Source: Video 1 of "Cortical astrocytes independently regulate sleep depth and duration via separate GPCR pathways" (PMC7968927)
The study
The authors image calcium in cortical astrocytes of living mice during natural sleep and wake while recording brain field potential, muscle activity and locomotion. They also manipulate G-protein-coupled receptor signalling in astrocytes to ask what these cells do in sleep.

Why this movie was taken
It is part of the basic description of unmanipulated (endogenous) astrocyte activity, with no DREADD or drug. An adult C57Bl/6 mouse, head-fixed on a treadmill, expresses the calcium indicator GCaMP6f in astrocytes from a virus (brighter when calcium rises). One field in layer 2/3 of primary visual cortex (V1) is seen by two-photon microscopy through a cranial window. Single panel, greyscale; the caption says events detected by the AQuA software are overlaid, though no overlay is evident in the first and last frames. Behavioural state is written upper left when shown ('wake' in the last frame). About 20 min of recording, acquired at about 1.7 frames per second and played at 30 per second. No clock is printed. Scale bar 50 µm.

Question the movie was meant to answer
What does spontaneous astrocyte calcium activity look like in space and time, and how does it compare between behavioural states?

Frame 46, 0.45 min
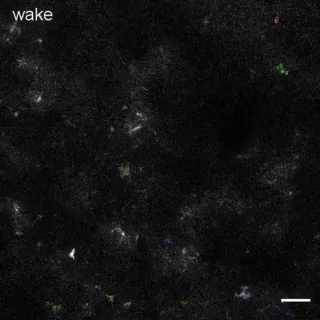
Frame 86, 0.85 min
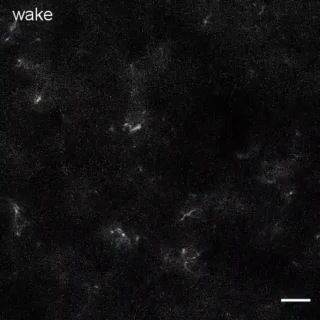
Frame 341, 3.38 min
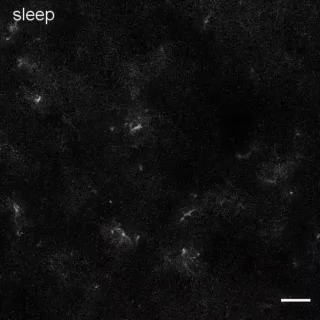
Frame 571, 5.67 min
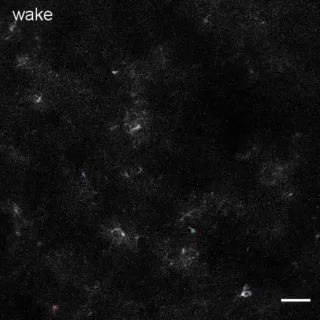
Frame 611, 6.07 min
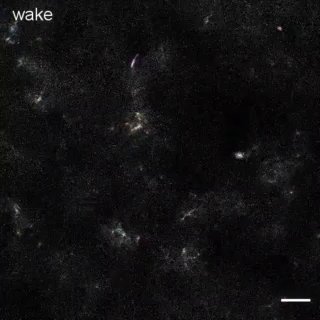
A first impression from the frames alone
The preludes to separate bursts seem to recruit the same small set of sites, as if the network had fixed first responders. Frames show: at 0.45 min about eight patches are active, seconds before the first burst. At 13.88 min, early in the burst that follows the third long sleep, about five occupy nearly the same places: the scale-bar-side patch, the other near-edge patch, a process between them, the patch below the central cell and the far one. The scale-bar-side patch is also on at 5.67 and 19.70 min, and the other near-edge patch at about the same place at 5.67, 9.40 and 19.70 min, all just before or at burst onset. I do not see this set in prelude frames for later bursts within one wake bout (14.73, 17.61 min). Inference: these may be low-threshold processes with many adrenergic receptors or near noradrenergic varicosities, giving a reproducible recruitment order. The notes called the preludes scattered and missed the repetition. Main rival: the same movement shifts the same structures into focus, since branches blur or sharpen in several of these frames.

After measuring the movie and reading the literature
A few spots tend to light up first
When calcium bursts sweep through brain support cells called astrocytes in a mouse, the spots light up in a partly repeatable order, and three small spots are among the earliest in 6 or 7 of 8 bursts.

First, what is missing: there is no static marker to exclude axial shift, no noradrenaline signal, no second untreated mouse. One test of the proposed mechanism came out against it: small bursts did not preferentially recruit early sites, and at frames 613-633 later sites responded more.

Astrocytes in this V1 field are nearly silent for minutes, then fire in bursts. Four named sites recur in the last frames before eight bursts: 5, 5, 7 and 7 of 8. All four appear together in only 3 of 8, but at least two appear in 8 of 8. Three are in the earliest fifth of sites in 6 of 8, 7 of 7 and 7 of 8 bursts; the fourth, below the central cell, in only 4-5 of 8. They are almost never active in quiet frames. Recurrence is not limited to bursts after sleep: some of the set precedes bursts at 1657 and 1777. The burst near 1489 lacks two of them.

The order extends beyond these sites. Among 114 sites, the order in each burst agrees with that in the others in 8 of 8 bursts by a fixed threshold (mean rho 0.41) and 6 of 8 by half of each site's own peak (0.33). A null that keeps spatial clustering reaches at most 0.22. It survives removing position, amplitude and brightness. Agreement is moderate, so 'fixed' is too strong, and by half-peak the number of repeatedly early sites does not exceed the shuffled maximum. Footprints repeat closely only at the scale-bar site.

The order also repeats in Video 2 (9 of 9 bursts) and Video 3 (8 of 8), both drug-treated DREADD mice. Lateral movement is under 0.3 px, and prelude frames show no matching darkening.

The cause is untested. Processes leading somata may contribute in Video 1, but the relation to bright structures is reversed in Video 2 and absent in Video 3, and order persists among sites far from them.

The source paper's Figures 1, 2, 5 and Figure 1 supplement 1 count and describe events without comparing sites across bursts. The nearest known result is in hippocampus: each astrocyte region has a consistent delay of up to seconds relative to global activity (PMC11089000). Stable cortical hotspots are also known (PMC8827655; PMC4632942). What remains new is a burst-by-burst cortical case with near-silent early sites.

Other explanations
1. Movement or focus (about 5%). Against: xy shift at most 0.3 px, no matching darkening, static structures within 6%, several-fold rises. A static red marker, needed to exclude axial shift, does not exist here.

2. Detection bias (10%). For: dim sites are earlier in Video 1 (rho 0.34), and the half-peak result is weaker. Against: order survives half-peak onsets, covariates and the dim half alone (0.38); the brightness relation reverses in Videos 2 and 3 (-0.22, -0.29).

3. Process-before-soma order (30% as a contributor, Video 1). For: weak lead of sites far from bright structures (rho -0.11, p=0.26; -0.21, p=0.03). Against as a general account: in Video 2 sites near bright structures lead (+0.40, +0.33), Video 3 shows no relation, and order persists among far sites alone (0.29-0.63 across movies, null maxima up to 0.21). Bright structures are only a proxy for somata.

4. Travelling wave or spatial clustering (5%). Against: quadratic position regressed out; toroidal null beaten in all three movies.

5. Colour overlay (1%). Against: minimum-RGB channel agrees; Videos 2 and 3 have no overlay.

6. Generally hyperactive sites. Against: near-silence between bursts at R1-R4.

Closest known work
Nearest: PMC11089000 (Nat Neurosci 2024, opened in passages). In hippocampal astrocytes the delay of each region to global activity was 'variable across ROIs but consistent for a given ROI and could be a few seconds long', with soma-free regions early and somata late. Same: site-specific delays of seconds in global events. Left as new: cortex, burst-by-burst testing, named near-silent early sites, and order not explained by brightness or distance from bright structures.

PMC8827655 (Sci Adv 2022, opened): calcium hotspot maps in cortical astrocytes stable over days; event density, not order.
PMC4632942 (Physiol Rep 2015, opened): fixed hotspots in V1 astrocytes; large synchronous events excluded.
PMC11649242 (eLife 2024, opened): cortical responses start in the arborization before the soma, and uses 'first responders'; sensory-evoked.
PMC11002016 (Nat Commun 2024, opened): individual cortical astrocytes keep a consistent peak time in novelty exploration.
PMC10278990 (Function 2023, opened): locomotion calcium starts in distal processes.
PMC10089924 (Nat Neurosci 2023, opened): V1 astrocytes, arousal and noradrenaline; no site order found.

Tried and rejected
Came out against: small-burst test of a threshold ladder (reversed at 613-633, none at 1421-1441); process-before-soma as a general account (reversed in Video 2, absent in Video 3). No decay of agreement with time between bursts. Image-similarity dips at 437-457 and 1261-1289 did not involve early sites. Site R5 (73,253) rejected: lit from frame 21 before B1 and otherwise in a prelude only in B6. The reader's limit to bursts after sleep was rejected, and R4 is downgraded to 4-5 of 8. Could not be run: static red marker, full frame-rate raw data, noradrenaline sensor or varicosity map, locus coeruleus stimulation, a second untreated mouse. Script error in a check was fixed in a check. Ten literature searches found no paper testing this exact order in cortex; that is not proof of absence.

